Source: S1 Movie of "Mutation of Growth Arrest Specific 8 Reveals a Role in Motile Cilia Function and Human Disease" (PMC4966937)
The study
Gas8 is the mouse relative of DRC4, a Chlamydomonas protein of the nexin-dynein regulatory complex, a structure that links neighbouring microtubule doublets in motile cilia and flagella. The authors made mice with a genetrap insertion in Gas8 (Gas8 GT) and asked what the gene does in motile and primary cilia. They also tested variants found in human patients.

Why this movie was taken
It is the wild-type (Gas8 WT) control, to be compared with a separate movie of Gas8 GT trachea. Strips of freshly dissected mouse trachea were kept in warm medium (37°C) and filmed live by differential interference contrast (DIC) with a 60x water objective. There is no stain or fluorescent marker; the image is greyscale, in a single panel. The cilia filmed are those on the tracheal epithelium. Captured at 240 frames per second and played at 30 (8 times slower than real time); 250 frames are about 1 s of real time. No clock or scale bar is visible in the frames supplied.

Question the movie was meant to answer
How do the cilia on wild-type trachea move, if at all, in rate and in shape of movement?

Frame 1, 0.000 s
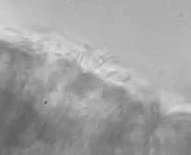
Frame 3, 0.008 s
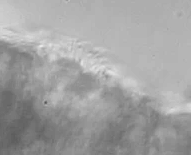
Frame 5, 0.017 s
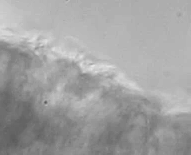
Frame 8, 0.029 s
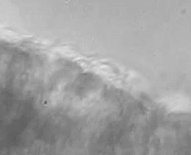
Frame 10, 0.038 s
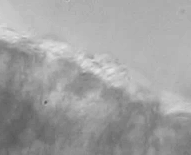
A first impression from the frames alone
Neighbouring wild-type groups beat at different rates, so their phase order slips instead of forming one locked metachronal wave. The notes give cycles of about 46 ms above the crest, 42 ms at the crest, 38-40 ms on the slope and 36-38 ms at the foot. The slope led the crest at first, followed it near 0.36-0.40 s, then led again. A strictly locked wave needs a common mean frequency, so this looks like partly coupled oscillators with phase slips. Inferred causes are intrinsic cell-to-cell differences, weak fluid coupling at a curved cut edge, or a graded load. The rate gradient is firmer than its cause, because one second holds only about 25 cycles and overlapping cilia could bias local periods.

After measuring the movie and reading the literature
Neighbouring patches of airway cilia keep separate rhythms
Along one short strip of normal mouse windpipe filmed for one second, two neighbouring stretches of cilia beat at clearly different rates (about 22 and about 25 to 28 beats per second), so the faster one runs several beats ahead of the slower one within that second.

What could not be shown comes first. The proposed mechanism, partly coupled oscillators making discrete phase slips, has no positive support here: 12 of 12 pairs of regions showed no significant dependence of slip on phase. Simulations show that the test would usually detect strong coupling across the main step (41 of 60 at 0.6 of threshold) but has almost no power for smaller rate differences. Cell borders are not visible and only one wild-type movie exists, so cause and repetition are untested.

The rate difference itself is secure in this fringe. All 7 upper blocks beat at 21.6-21.9 Hz and all 10 lower blocks at 25.3-28.1 Hz; the difference appears in 4 of 4 time windows and at base, mid and tip height. Periods of 46.2 ms above the crest to 36.4 ms at the foot agree closely with the first reader's estimates. Harmonics mostly agree. Above crest and far foot differ by 4.7 cycles in 0.975 s, while surrogate fringes with one shared rhythm spread by at most 0.18. There are no repeated frames and almost no drift.

The pattern looks like patches rather than a smooth slope. A long slow stretch ends in a step near x 90, and 0 of 75 simulated smooth gradients matched the data as poorly fitted by a line, although heavier blur than I tried might. The slow stretch's two sampled parts stay together, but that locking does not exceed its null.

Several measurements complicate the picture. A 17.5 Hz patch lies in the slow stretch and is strongest near the cell surface. Two rates mix on the lower slope, making counts there uncertain by a cycle. The far foot is slightly slower. Six blocks beyond the step sped up by 1.0-2.8 Hz while two foot blocks slowed. The claimed single swap of leader and follower is too simple.

The best reading is local domains, probably cells or small groups, beating at different rates without locking across the main step (about 80%). The mutant movie is also patchy but is not a replicate.

The source paper pools rates, 17.0 Hz for wild type, and I found no discussion of local rates or synchrony. Frequency patches limiting synchrony are already established in zebrafish nose, and two locked groups with double peaks between them in Volvox. In nine searches I found no matching edge-on analysis of wild-type mouse trachea, but this is an expected example of a known kind.

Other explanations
1. Overlapping cilia at different depths mixing signals: about 65% likely as a local contributor (18/22 Hz split depends on height above the surface, 25.5/28 Hz mix on the lower slope); under 10% as the whole explanation, since it still needs cilia of different rates.
2. One locked wave misread through noise: under 2% (real spread 4.7 cycles, surrogates at most 0.18).
3. Frame, drift or camera artefact: under 2%; a timing error would affect all positions alike (inference).
4. Smooth gradient of load or curvature setting the rate: about 15%. The simulated smooth gradients matched the data in 0 of 75 runs, but they were simple, and load could also act in patches. Position and cell identity cannot be separated in one field.
5. Rates wandering in time rather than fixed: about 40% as a contributor; it cannot explain the order holding in 4 of 4 windows.
6. Partly coupled oscillators with discrete phase slips, as the reader proposed: about 40% as a true description, from knowledge of other ciliated tissues; not shown here.

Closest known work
Nearest: PMC9940908 (opened at passages), zebrafish nose. Beat frequency is heterogeneous but organised in patches, stable over 10 min and consistent across depth; sparse labelling suggests cilia of one cell share a rate; synchrony is confined to local domains. Same: local rate patches, no global locking. Differs: species, tissue, view. Left as new: only an edge-on wild-type mouse trachea example.
PMC4528573 (opened at passages), Volvox: two phase-locked groups of different rate, double spectral peaks in the transition region, recurrent phase defects, reproduced by a frequency-bias model. Same: two rates and mixed double peaks. Differs: defects demonstrated there, not here.
PMC11444503 (opened at passages): human and ferret airway has metachronous and non-metachronous regions, the latter with several frequencies.
PMC8008965 (opened at passages): mouse trachea, nNOS-mutant cells beating out of synchrony with neighbours.
PMC10394421 (opened at passages): frequency maps and distributions in cultured mammalian airway.
PMC8827335 (opened at passages): area-averaged rates and waves.
PMC4204823 (abstract only): Spag6-null trachea not synchronised.

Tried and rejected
Single locked wave. Repeated frames or drift. Straight gradient: worse fit, and simulated smooth gradients do not give the plateau pattern in 0 of 75 runs at the blurs tried. Coupled phase slips: no evidence in 12 of 12 pairs, limited power. Sudden phase jumps at s about 60, 125 and 150 were not counted as slips because two frequencies coexist there. Single lead-follow-lead swap. S2 as a clean replicate. Strictly monotonic gradient.

